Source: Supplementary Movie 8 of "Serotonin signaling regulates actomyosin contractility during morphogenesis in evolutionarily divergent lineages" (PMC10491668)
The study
The authors change the levels of serotonin receptors and other cell-surface receptors in Drosophila embryos and film Myosin II and cell junctions in the ectoderm during germ-band (axis) extension.

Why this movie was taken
It combines extra serotonin receptor 5HT2A with knockdown of three Toll receptors. Four rows, top to bottom: control; 5HT2A++ (5HT2A overexpression); Toll-2,6,8 RNAi (injected double-stranded RNA); 5HT2A++ with Toll-2,6,8 RNAi. In the matching figure the embryos without RNAi are water-injected. Left column: sqh::mCherry (Myosin II regulatory light chain). Right column: Ecad::GFP (E-cadherin, cell outlines). Both are shown in grey. Live 100X spinning-disk imaging; each frame is a maximum projection of the 10 most apical planes, 0.5 µm apart, every 15 s. The printed clock (min:sec) runs from -05:00 to 19:30; time zero is not defined for this movie. No scale bar is visible. In the paper, vertical junctions are called DV-oriented and horizontal ones AP-oriented.

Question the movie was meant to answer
How do the amount and distribution of Myosin II compare among the four conditions over time?

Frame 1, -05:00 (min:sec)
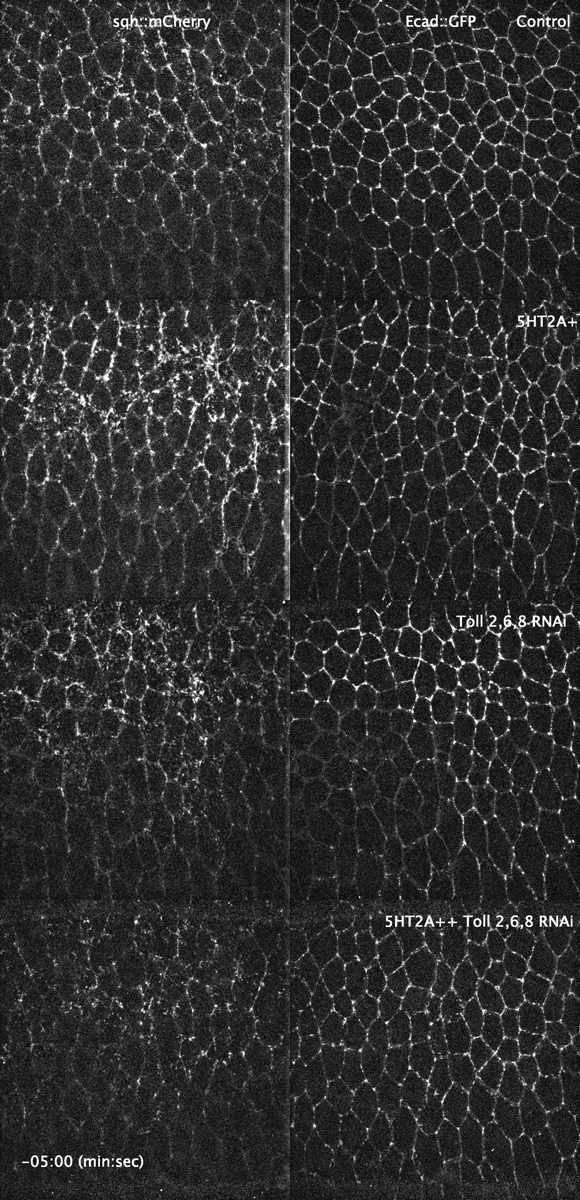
The ectoderm is an epithelial sheet whose cells are joined by E-cadherin and pulled on by apical actomyosin. In wild-type germ-band extension, GPCR signaling through Rho1 and Rok activates Myosin II in medial-apical pulses and at junctions. Myosin II enriched on DV-oriented junctions shrinks them, so cells intercalate and the tissue lengthens along AP. Toll-2, 6 and 8, expressed in stripes, help bias Myosin II to these junctions. The experiment asks whether extra 5HT2A can still raise or polarize Myosin II when these Tolls are depleted.

At this first time point all four sheets are intact, with continuous E-cadherin outlines. Myosin II is already graded along DV: stronger among the compact cells at one side, weak in the DV-elongated cells opposite, which are probably being stretched by neighbouring tissue movements. Control cells carry moderate junctional and punctate apical Myosin II. 5HT2A++ cells have the most, in dense apical clusters and bright, near-continuous lines along DV-oriented junctions. Toll-2,6,8 RNAi cells have a speckled apical network with fewer aligned lines, and the combined condition looks dimmest. These are single embryos with no defined time zero, so part of the difference could reflect developmental stage or focal depth.

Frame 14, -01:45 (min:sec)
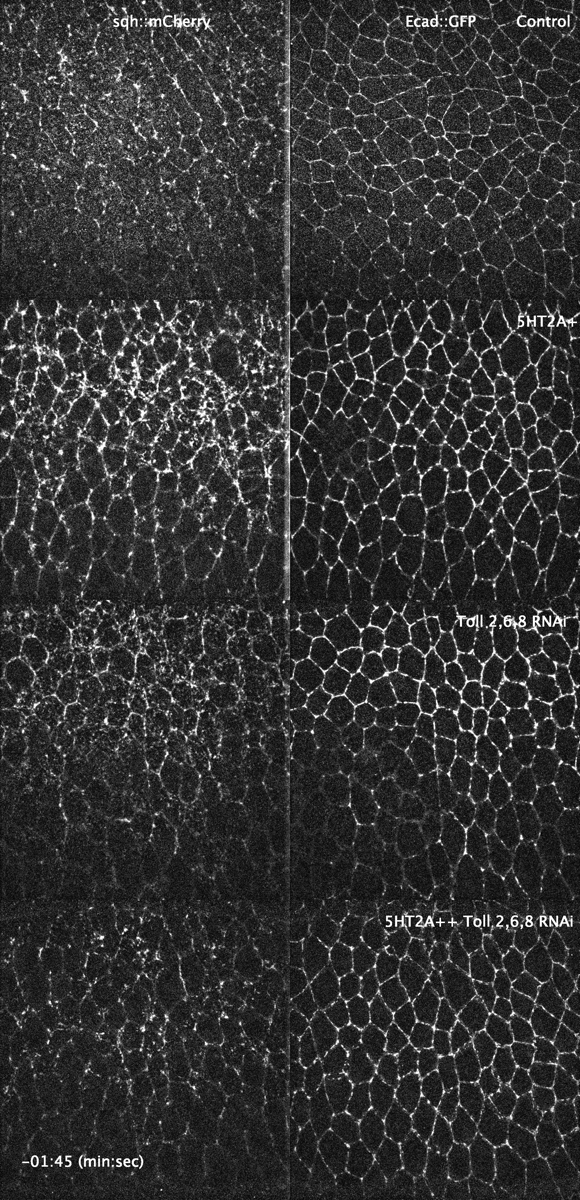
In the 5HT2A++ ectoderm, cells keep apical Myosin II highly active while the whole sheet moves. Cells travel about one cell diameter along DV, toward the DV-elongated cells, so the apparent spread of the strong zone is largely tissue being carried. In wild-type embryos germ-band cells first move ventrally, pulled by the invaginating mesoderm [PMC11081494]; this motion probably has that origin. Medial-apical clusters appear, fade and re-form in different cells within tens of seconds, which fits pulsatile contraction. Myosin II now outlines junctions in several orientations, so single lines stand out less, yet DV-oriented junctions stay about 1.2 times as bright as AP-oriented ones. Extra receptor probably drives more Rho1–Rok activation, but these images do not show that directly.

Control cells change shape first: from slightly DV-elongated they become isotropic by about -02:30 and then slightly AP-elongated, while cells of the other three sheets remain DV-elongated. The control is therefore probably further along in germ-band extension. Its dimmer Myosin II at the end is hard to read because E-cadherin also weakens and haze rises, as a focus shift would cause.

Toll-2,6,8 RNAi cells retain a fine apical Myosin II mesh, so Toll depletion has not abolished contractility. In the combined condition, Myosin II remains sparse, in puncta and short DV-oriented segments, despite clear E-cadherin outlines.

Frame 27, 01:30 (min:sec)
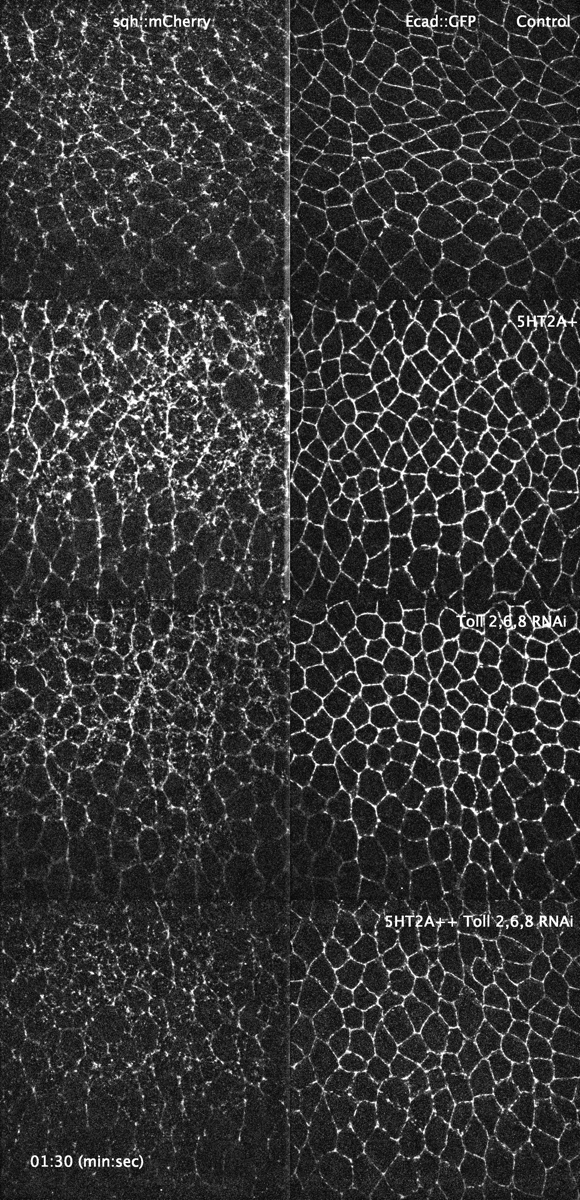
In the 5HT2A++ ectoderm, cells sustain strong Myosin II contractility both medially and at junctions. Medial-apical clusters keep forming and dissolving in different cells, while long Myosin II lines become clearer along DV-oriented junctions, some extending into the weaker zone. DV-oriented junctions are now about 1.3 times as bright as AP-oriented ones, slightly more than before, so extra receptor raises Myosin II without abolishing its polarity. Cells keep moving along DV by about another cell diameter, and the edge of the strong zone advances no faster than they do.

Control cells regain clear Myosin II in apical puncta and on DV-oriented to oblique junctions. Because E-cadherin sharpened and haze vanished within 30 s, their earlier dimness was mainly a focus effect. Many are now clearly AP-elongated, probably stretched by tissue movement as well as by their own contraction, whereas cells of the other three sheets are still DV-elongated on average.

Toll-2,6,8 RNAi cells gain Myosin II, increasingly outlining junctions in many orientations around compact cells. Their E-cadherin brightens steadily too, so Myosin II accumulation and changing imaging depth cannot be separated. Cells of the combined condition still hold fine puncta and a few short DV-oriented segments, below Toll RNAi alone. This argues against simple addition of the two treatments, although these are single embryos.

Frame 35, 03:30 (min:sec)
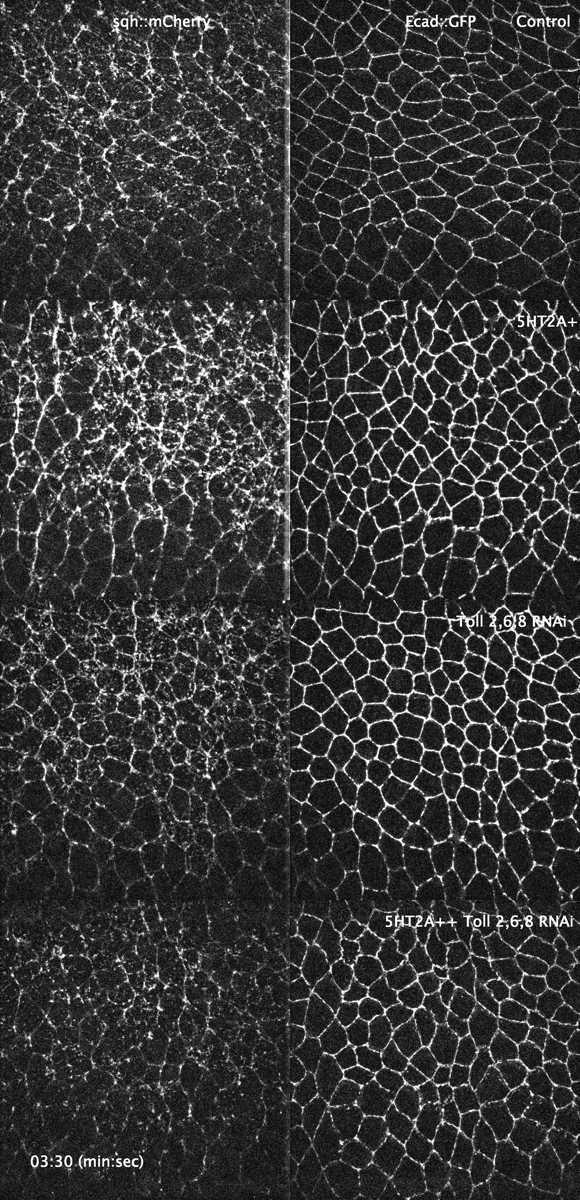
In the 5HT2A++ ectoderm, cells now organize part of their abundant Myosin II into supracellular cables. Toward one AP end of the field, neighbouring DV-oriented junctions join into long, bright lines several cells long, while cells toward the other end keep dense medial-apical clusters that change within 15–30 s. Linked junctions probably pull together, and in wild-type embryos such cables can drive multicellular rosettes, but no clear rosette resolution is visible here. High Myosin II thus still coexists with planar polarity, though unevenly across the tissue.

Control cells remain strongly AP-elongated. Their oblique Myosin II lines persist for much of the interval, then give way to a more punctate pattern, consistent with turnover of contractile structures.

Toll-2,6,8 RNAi cells stay compact and nearly isotropic, with Myosin II outlining junctions in many directions. Cells of the combined condition gain modestly in puncta and junctional Myosin II, but E-cadherin brightens too, so focus may contribute; they remain far below 5HT2A++ alone.

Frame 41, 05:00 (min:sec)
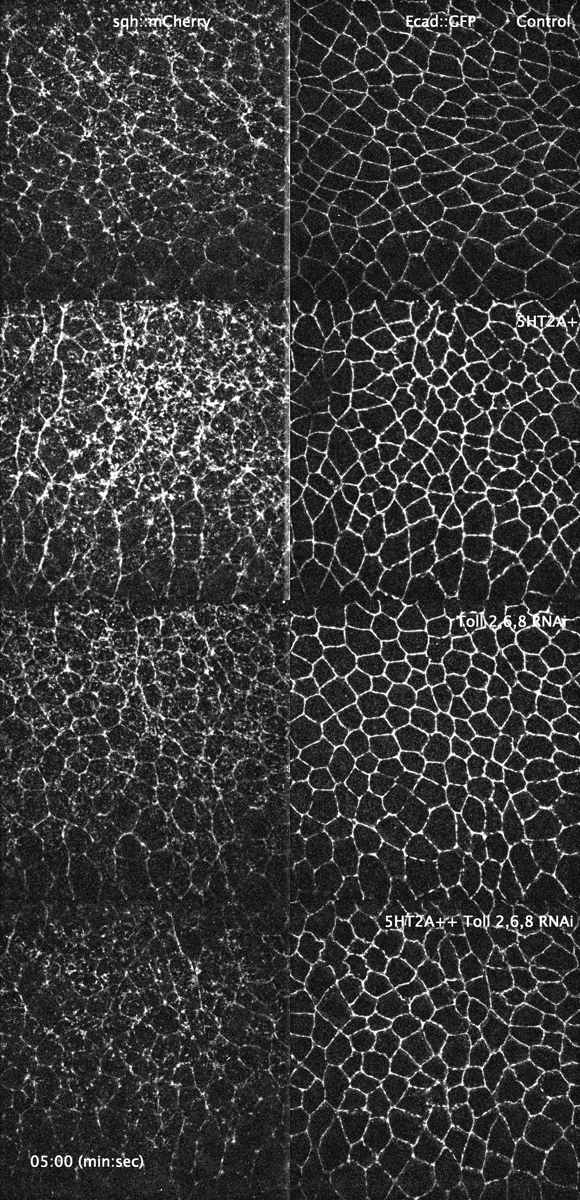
In the 5HT2A++ ectoderm, cells keep two contractile pools of Myosin II active that differ in stability. The DV-oriented cables persist throughout these 90 s, bending and tilting as the tissue moves, whereas medial-apical clusters between them rearrange within 15–30 s. Cable persistence probably reflects tension and sustained Rho1–Rok activity at linked junctions, while the clusters behave like pulses. These cells also intercalate: between 00:00 and 05:00, 10 of 152 tracked neighbour contacts are lost, nearly all across DV-oriented junctions, and new contacts appear between DV neighbours.

Control cells exchange neighbours similarly (9 of 105 contacts, all DV-oriented) and rebuild oblique to DV-oriented junctional lines among apical puncta, so the punctate phase noted earlier was a brief fluctuation.

Toll-2,6,8 RNAi cells keep their neighbours, losing none of 139 tracked contacts, although junctional Myosin II is clearly present. Reduced intercalation is also reported in Toll-2,6,8 mutants [PMC9116419]. They stay compact, with a fine medial mesh and Myosin II on junctions of many orientations. Cells of the combined condition lose none of 82 contacts; individual clusters fade, but their overall Myosin II holds its slow gain, with thin DV-oriented segments about 1.3 times as bright as AP-oriented junctions. The weak level therefore does not mean lost polarity, perhaps because residual Tolls or other cues remain.

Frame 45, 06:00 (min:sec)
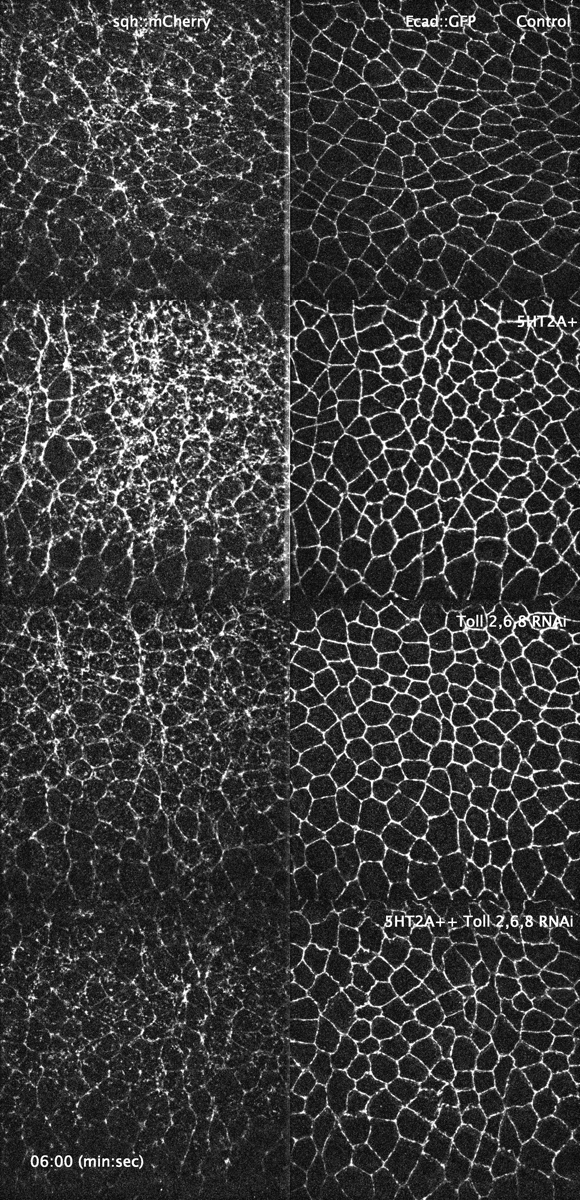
In the 5HT2A++ ectoderm, cells separate their two Myosin II pools more clearly near the cables. Over about 45 s, a few cells lose most of their medial-apical Myosin II while their junctions stay strongly labelled. The clearest is an unusually large cell beside the main cable: as its medial Myosin II drops, its polygonal E-cadherin outline expands by about a tenth, to nearly three times the typical cell area. A relaxed apex between medial pulses explains this best, since it was large and polygonal beforehand; junctional Myosin II probably turns over more slowly. The DV-oriented cables bend around such cells without breaking, while cells farther along AP keep dense, changing medial clusters.

Toll-2,6,8 RNAi cells strengthen a DV-oriented Myosin II line spanning several cells, to about 1.5 times the brightness of other junctions, with a weaker one nearby. Depletion therefore leaves capacity for local alignment. One candidate is a parasegment boundary, where Myosin II enrichment survives loss of these three Tolls [PMC9687003], but no marker identifies it here.

Control cells shift from oblique lines toward apical clusters and remain AP-elongated. Cells of the combined condition form a brighter DV-oriented patch, and their DV bias rises, but Myosin II stays low despite clear E-cadherin.

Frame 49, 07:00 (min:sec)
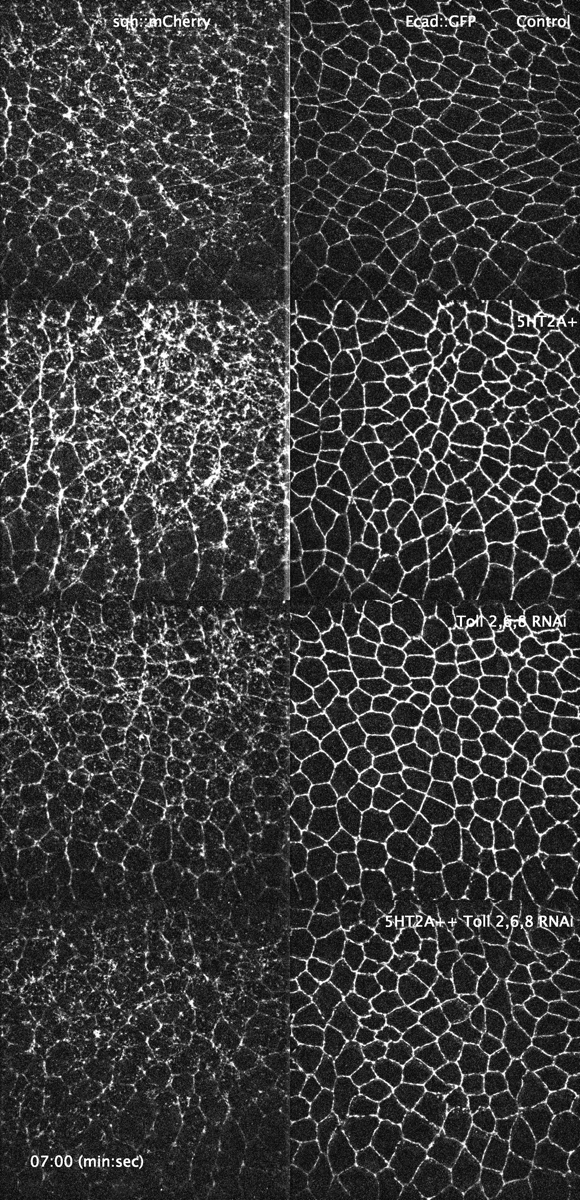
In the 5HT2A++ ectoderm, the large cell that had cleared its medial-apical Myosin II goes through a contractile pulse. Medial signal returns by 06:45, more than doubling, and its E-cadherin-outlined apex shrinks by nearly a fifth; by 07:00 the signal is falling and the apex is widening again. Contraction in step with medial Myosin II, with no division, argues against mitotic rounding. Nearby, at the edge of the strong zone, a dense medial cluster assembles in about 15–30 s. DV-oriented cables persist, and several roughly parallel lines now run between the elongated cells with little medial Myosin II, so junctional polarity does not require strong medial activity in the same cells at that moment.

Control cells restore oblique Myosin II lines while keeping apical clusters.

In Toll-2,6,8 RNAi cells, the multicellular DV-oriented line dims slightly and looks patchier, but the same boundary remains about 1.4 times as bright as other junctions. Cells of the combined condition dim their brightest DV-oriented patch and gain scattered apical clusters, yet DV-oriented junctions overall are about 1.5 times as bright as AP-oriented ones. Myosin II there is low but still polarized.

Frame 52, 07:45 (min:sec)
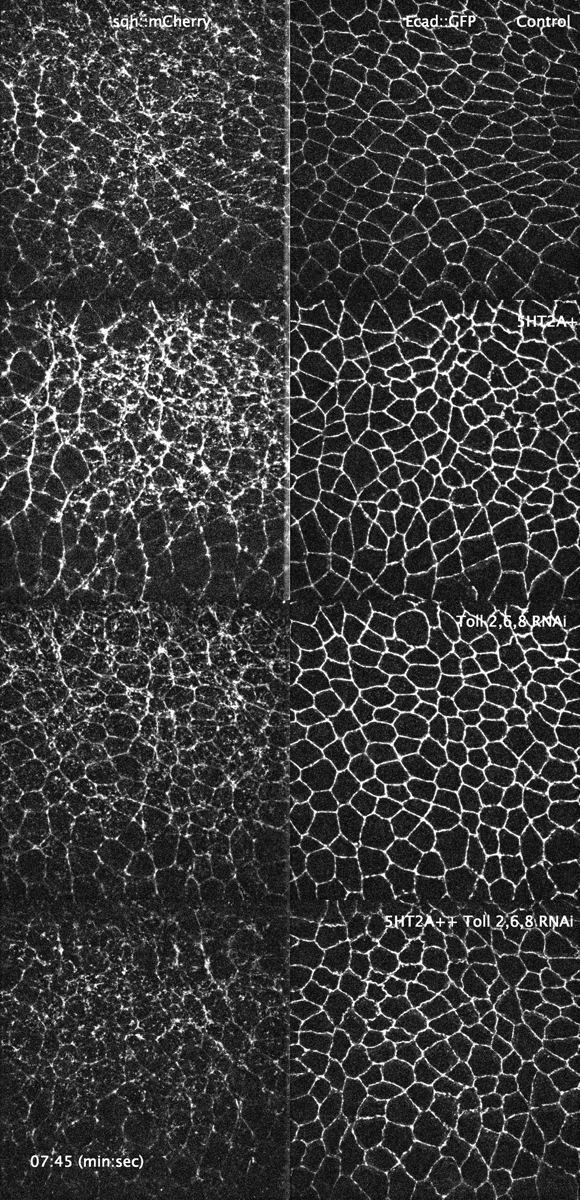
In the 5HT2A++ ectoderm, more cells clear their medial-apical Myosin II while their junctional pool stays strong. The large cell beside the main cable, fresh from its pulse, empties again within 30–45 s and its apex regains about a tenth in area, as expected when a medial pulse ends. Others near the cables and at the DV edge of the strong zone open similarly. The dense cluster noted earlier at the zone's margin disperses within about 15 s. Medial activity therefore switches off for different lengths of time in different cells. The cables bend around the open cell without breaking, so linked junctions hold Myosin II beside an inactive apex.

Control cells lose some oblique line continuity and show more fine apical puncta. Toll-2,6,8 RNAi cells keep Myosin II on junctions of many orientations, while their multicellular DV-oriented boundary stays enriched at a nearly constant level, so this alignment is longer-lived than a medial cluster. Cells of the combined condition disperse clusters into fine puncta, with a short DV-oriented segment appearing, and Myosin II stays low despite clear E-cadherin.

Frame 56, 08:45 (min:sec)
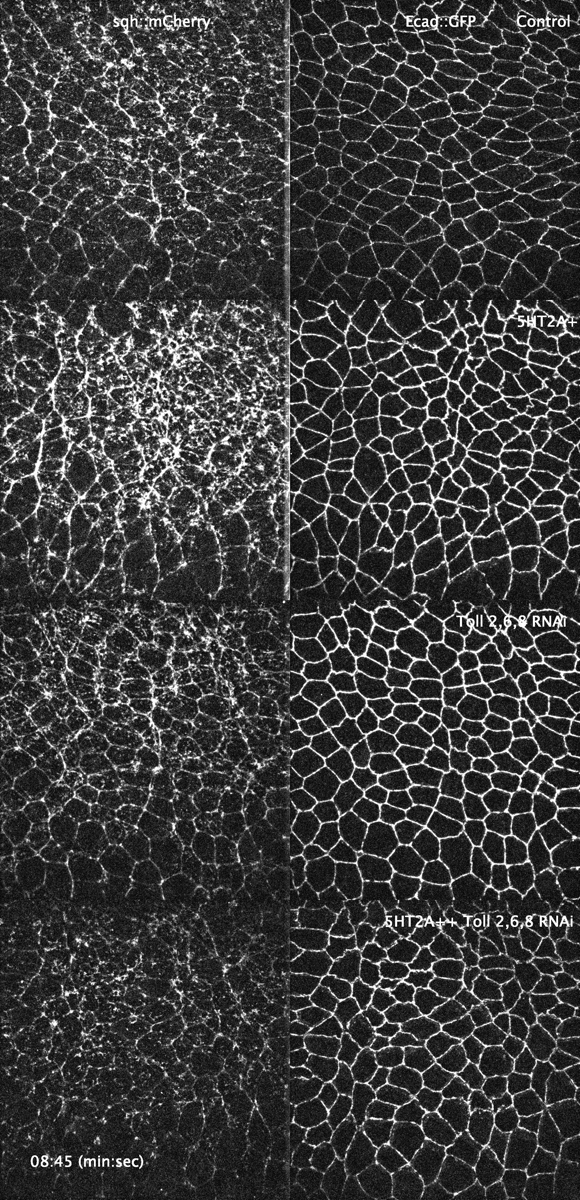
In the 5HT2A++ ectoderm, cells shift Myosin II activity toward the medial-apical pool away from the main cables. Over this minute, fine, dense clusters fill more apices there and blur the junctional outlines, while several formerly open cells refill. The DV-oriented cables persist but look thinner and less continuous by the end, perhaps because Myosin II is lost from them or tension is redistributed. The large quiet cell beside them stays nearly empty, and its E-cadherin outline remains a slightly DV-elongated polygon of almost constant area. It is neither rounding up nor contracting, so this looks like a pause between pulses, now longer than the clear interval before its last pulse.

Toll-2,6,8 RNAi cells assemble several short, roughly parallel DV-oriented Myosin II lines, mainly in the last 30 s; the brightest lies on the same boundary as the earlier multicellular line, which strengthens again to about 1.5 times other junctions. Local alignment there is maintained and fluctuates.

Control cells remain AP-elongated with punctate Myosin II and a few DV-oriented to oblique lines. Cells of the combined condition only reshuffle sparse puncta and still lack the 5HT2A++ response.

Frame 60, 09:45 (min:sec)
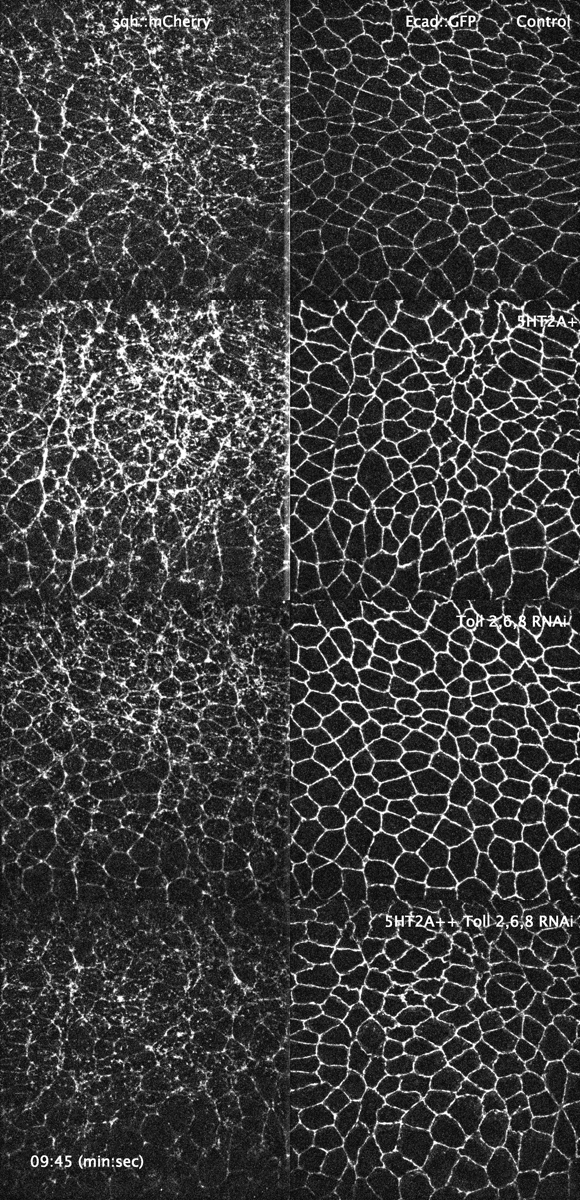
In the 5HT2A++ ectoderm, cells away from the main cables gather part of their scattered medial-apical Myosin II into brighter junctional outlines and a few dense foci. Outlines around many apices become clearer by about 30 s, then star-like foci with fine radiating strands appear between cells. Probably the apical actomyosin meshwork is pulling on junctions and vertices as pulses end, though flow itself cannot be resolved here. The longest DV-oriented cable remains continuous and bends beside the quiet cell, so its thinning noted earlier did not lead to collapse. A neighbouring cable is patchier, showing that cables differ in stability. The large quiet cell keeps its open apex and begins to regain faint medial Myosin II at the end; no division is visible.

Toll-2,6,8 RNAi cells lose their shorter DV-oriented lines to a finer mesh, but one boundary several cells long stays about 1.4 times as bright as other junctions. Control cells remain AP-elongated and keep a few DV-oriented lines among puncta. Cells of the combined condition form a few brighter clusters and hold a DV-oriented line along one boundary at about 1.5 times other junctions, although overall Myosin II stays low.

